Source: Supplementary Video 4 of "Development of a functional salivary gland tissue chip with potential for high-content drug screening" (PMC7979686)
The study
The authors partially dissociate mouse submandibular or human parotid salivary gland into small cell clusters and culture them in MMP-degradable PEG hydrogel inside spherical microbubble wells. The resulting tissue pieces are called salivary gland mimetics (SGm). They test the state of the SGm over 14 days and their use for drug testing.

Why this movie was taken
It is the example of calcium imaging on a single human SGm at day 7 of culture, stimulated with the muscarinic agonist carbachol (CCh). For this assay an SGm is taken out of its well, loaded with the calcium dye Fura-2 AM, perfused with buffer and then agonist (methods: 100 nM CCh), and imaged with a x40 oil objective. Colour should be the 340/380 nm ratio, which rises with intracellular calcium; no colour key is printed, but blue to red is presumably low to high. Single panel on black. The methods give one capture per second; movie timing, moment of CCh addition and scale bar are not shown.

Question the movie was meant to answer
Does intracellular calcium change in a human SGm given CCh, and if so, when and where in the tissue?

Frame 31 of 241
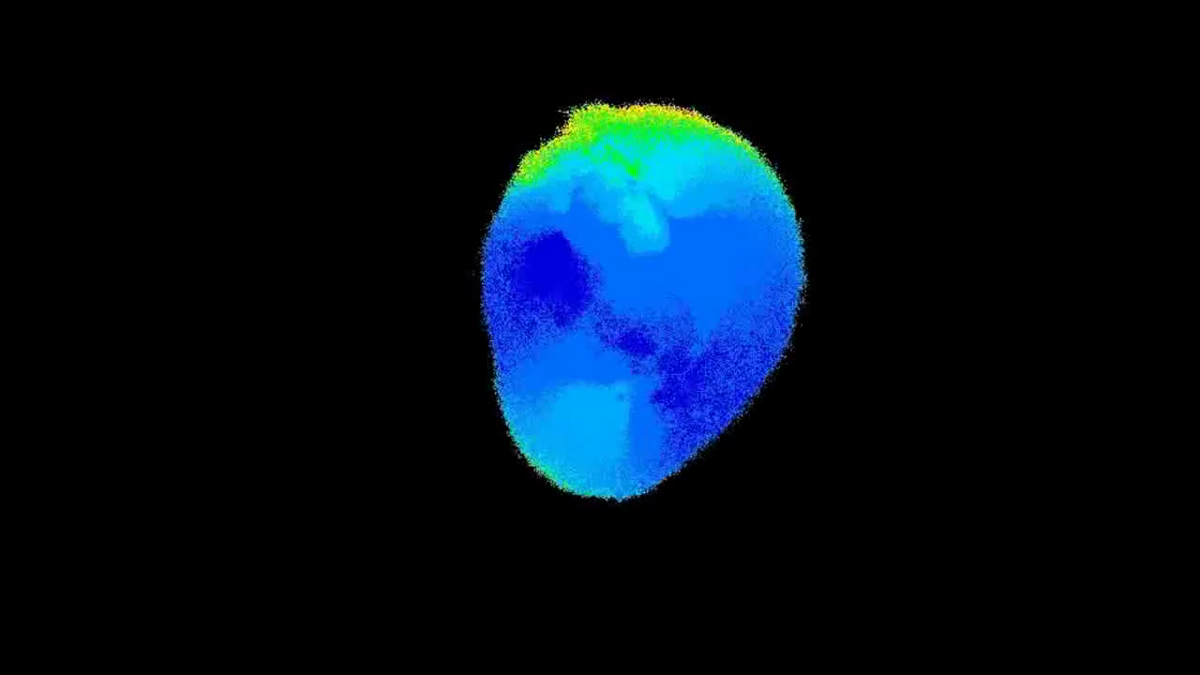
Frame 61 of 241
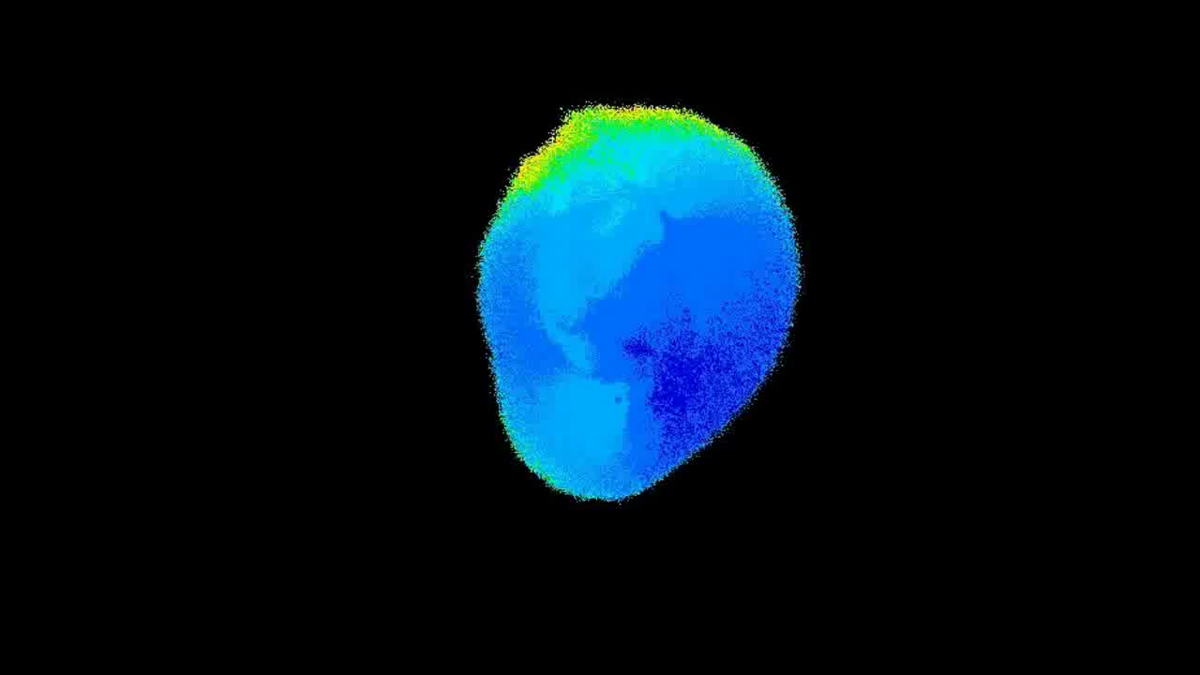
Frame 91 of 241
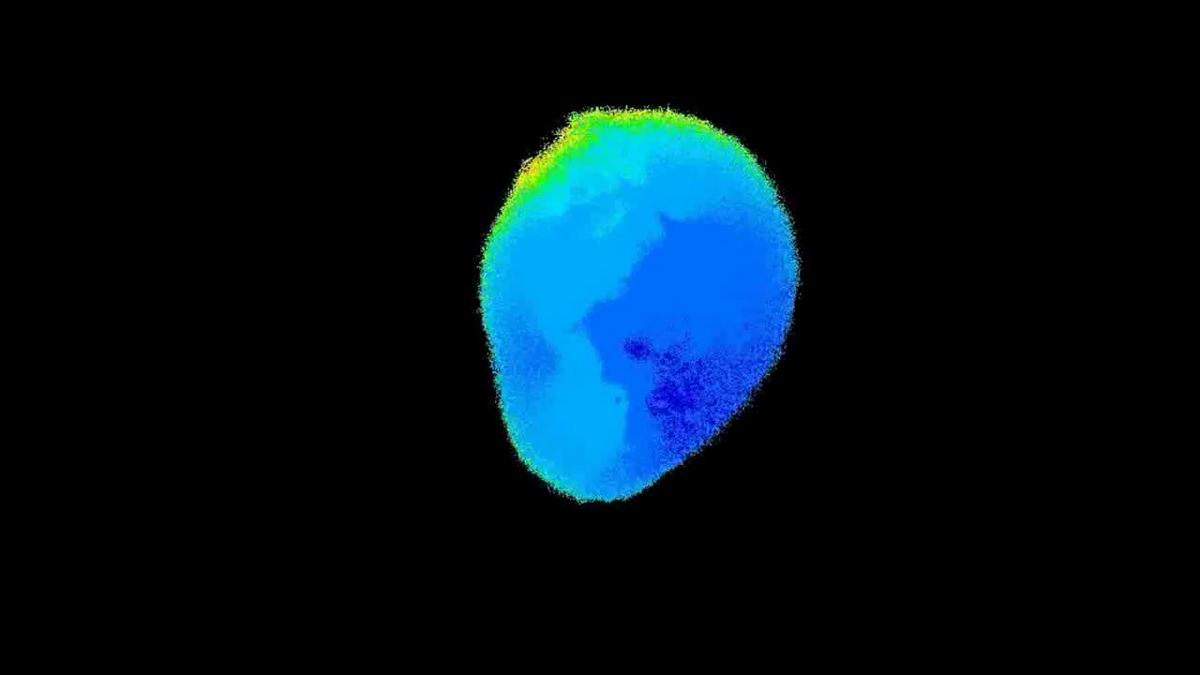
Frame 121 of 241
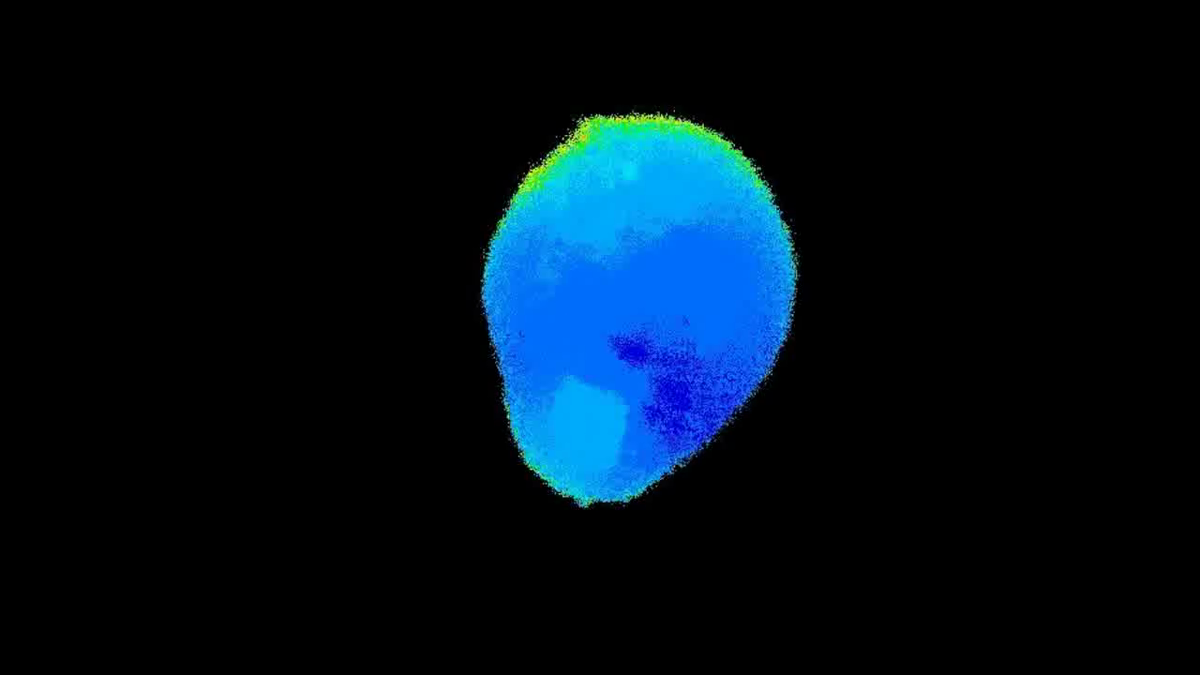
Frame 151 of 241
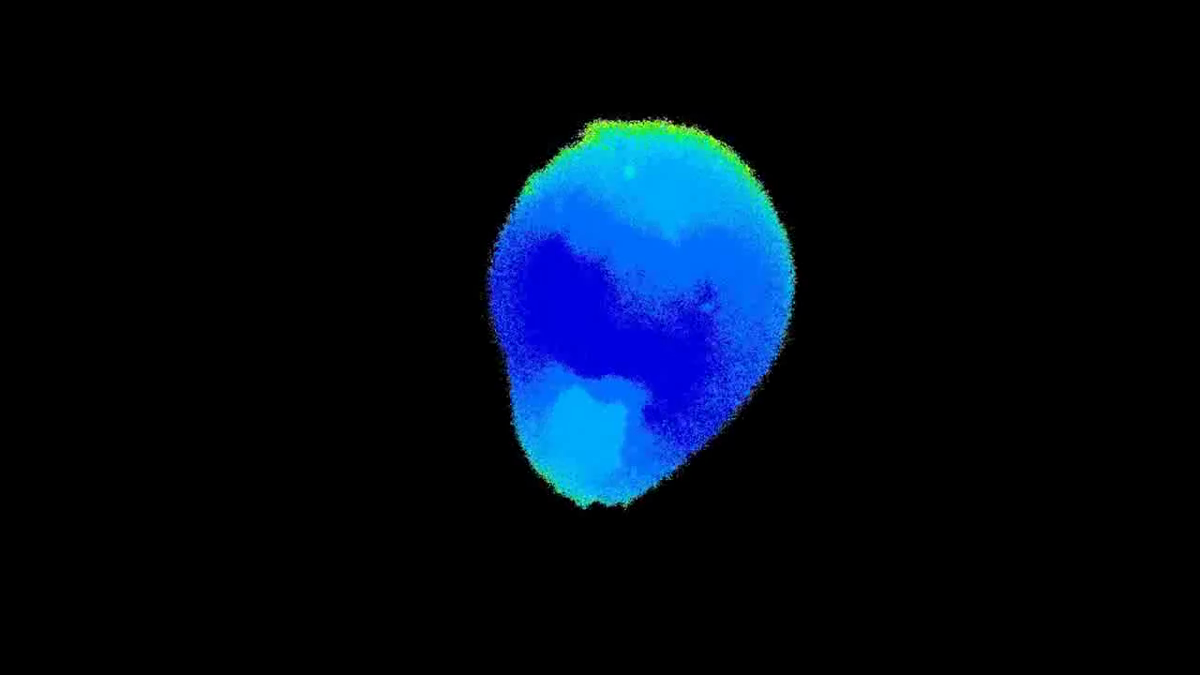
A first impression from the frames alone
Calcium rises fast and reversibly in one sector of the mimetic, not in the whole tissue. Seen: the flank held some of the lowest ratios until about frame 47. It jumped by frame 55, stayed raised until about frame 101 and had largely fallen by frame 121. The upper centre did not visibly rise, and the opposite flank rose only weakly and late. Known: muscarinic receptors acting through Gq and IP3 give fast ER release, and Orai1 entry sustains it. Inference: this is the best candidate for the carbachol response, restricted to cells with more receptors, better agonist access or stronger coupling. Addition time is unmarked, so a spontaneous regional event remains possible.

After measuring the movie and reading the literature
Carbachol raises calcium mainly in one sector
In one lab-grown piece of human salivary gland, the strong calcium rise during carbachol exposure was confined to one side, and the paper's own graph for this experiment closely matches that responding side.

Salivary tissue secretes when acetylcholine, or its mimic carbachol, raises calcium in its cells. This movie was meant to show that in one human mimetic after a week in culture. What cannot be tested comes first: there is no vehicle, atropine, tracer or staining for this piece, so why one part responds is open, and everything below is one specimen seen through display colours.

The observation holds. The left flank and shoulder were low or falling until frame 47, rose over about six frames with a sharp step at 52-53, peaked near 73 and fell to a minimum near 150. A rise of more than one colour level occurred in 170 of 395 left blocks and 0 of 405 right blocks, and the sides still differed when blocks of equal starting level were compared. The upper sector switched on together; a front then moved down the bridge over frames 55-61. The outline moved only a pixel or two.

The first reader could not separate agonist response from spontaneous event because addition was unmarked. The source figure makes the agonist much more likely. Fig. 5p, day 7 human carbachol, has the same early decline, step, dip, second peak, fall and slow late rise. Digitised by eye, it fits the best block at r = 0.99, while four other traces reach at most 0.88 even with a lag of up to 20 frames. The small plateau wiggles agree less well, r = 0.58-0.70. I infer that the plotted trace came from this recording, inside the responding sector; the whole-tissue mean fits at only 0.71. On that inference carbachol was present in frames 45-119, at about 2.45 s per frame.

'Not in the whole tissue' needs softening. The palette is coarse, and half of the unchanged blocks sit exactly on one colour, hiding small changes. The lower right rises slowly and falls in time with the sector, and 130 of 405 right blocks rose slightly. Part of the left, already at higher levels, did not respond. The strong response is regional; a weak one is wider.

The only other single-mimetic movie, from mouse, is patchy but not one-sided. Regional sensitivity is already reported in living mouse gland, where receptor density was one suggestion. What is left as new is narrow: in this human piece the response is one-sided, and the representative trace fits that side rather than the whole. The text and figures read do not say so. It is an ordinary carbachol response with a useful caution about the trace.

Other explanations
1. Spontaneous regional event. For: other slow local changes occur (hot spot decay at frames 1-25, late rises after about 160). Against: onset and fall bracket the CCh bar of the matching trace, and no other tested time has a step over 1 level. About 0.05; the proper test, vehicle or atropine, cannot be run.

2. Whole tissue responds equally and the palette hides it. For: half of the unchanged blocks are pinned, and right-lower tissue rises and falls weakly. Against: 0 of 405 right blocks over 1 level, and matched starting levels still differ. About 0.05 for equal response; a weak wider response is likely.

3. Agonist access, depth, or out-of-focus light. For: late weak right-lower rise and a travelling lower front; widefield light could carry some signal sideways (inference). Against: the first step is within about a frame over about 150 px, and the right never catches up. About 0.15 as main cause of the pattern; untestable without a tracer.

4. Movement, focus or splice. Against: 1-2 px outline shift, distant regions steady, same step in Fig. 5p. Under 0.03.

5. ATP rather than CCh. For: the text cites this video in an ATP sentence. Against: supplement title says CCh, and the ATP trace fits worse (at most 0.82 at zero lag). Under 0.05.

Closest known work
PMC8352588 (opened by passages), nearest: mouse submandibular gland in vivo, nerve stimulated. Reports 'considerable spatial heterogeneity in the responsiveness and peak amplitude of cells', with sections of greatest sensitivity, and suggests receptor density or nearness to synapses. Same: regional responsiveness of salivary cells. Differs, and all that is left as new: one human cultured mimetic, bath carbachol, a one-sided pattern (170 of 395 against 0 of 405 blocks), and the finding that the published trace fits only that side.

PMC7979686 (source; text passages and figures): same time course, no sector statement found.

PMC9174290 (opened by passages): human salivary organoids respond to CCh, blocked by atropine; flow cytometry of dissociated cells, so no spatial pattern.

PMC6203801 (opened; my keywords gave no match): intravital calcium imaging; only its abstract was compared.

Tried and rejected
Splice or duplicates: no sign; frame-difference peaks recur every 12 frames, as video compression would give. Movement at onset: too small. Other published traces as the match: rejected. Equal response hidden by the palette: rejected by baseline matching. Onset values of 41 in 28 blocks are threshold hits at the window edge, not early responders. A wave speed in micrometres is not possible without a scale bar. Seven literature searches showed no human SGm report of a one-sector response; they cover titles and abstracts of open papers only.

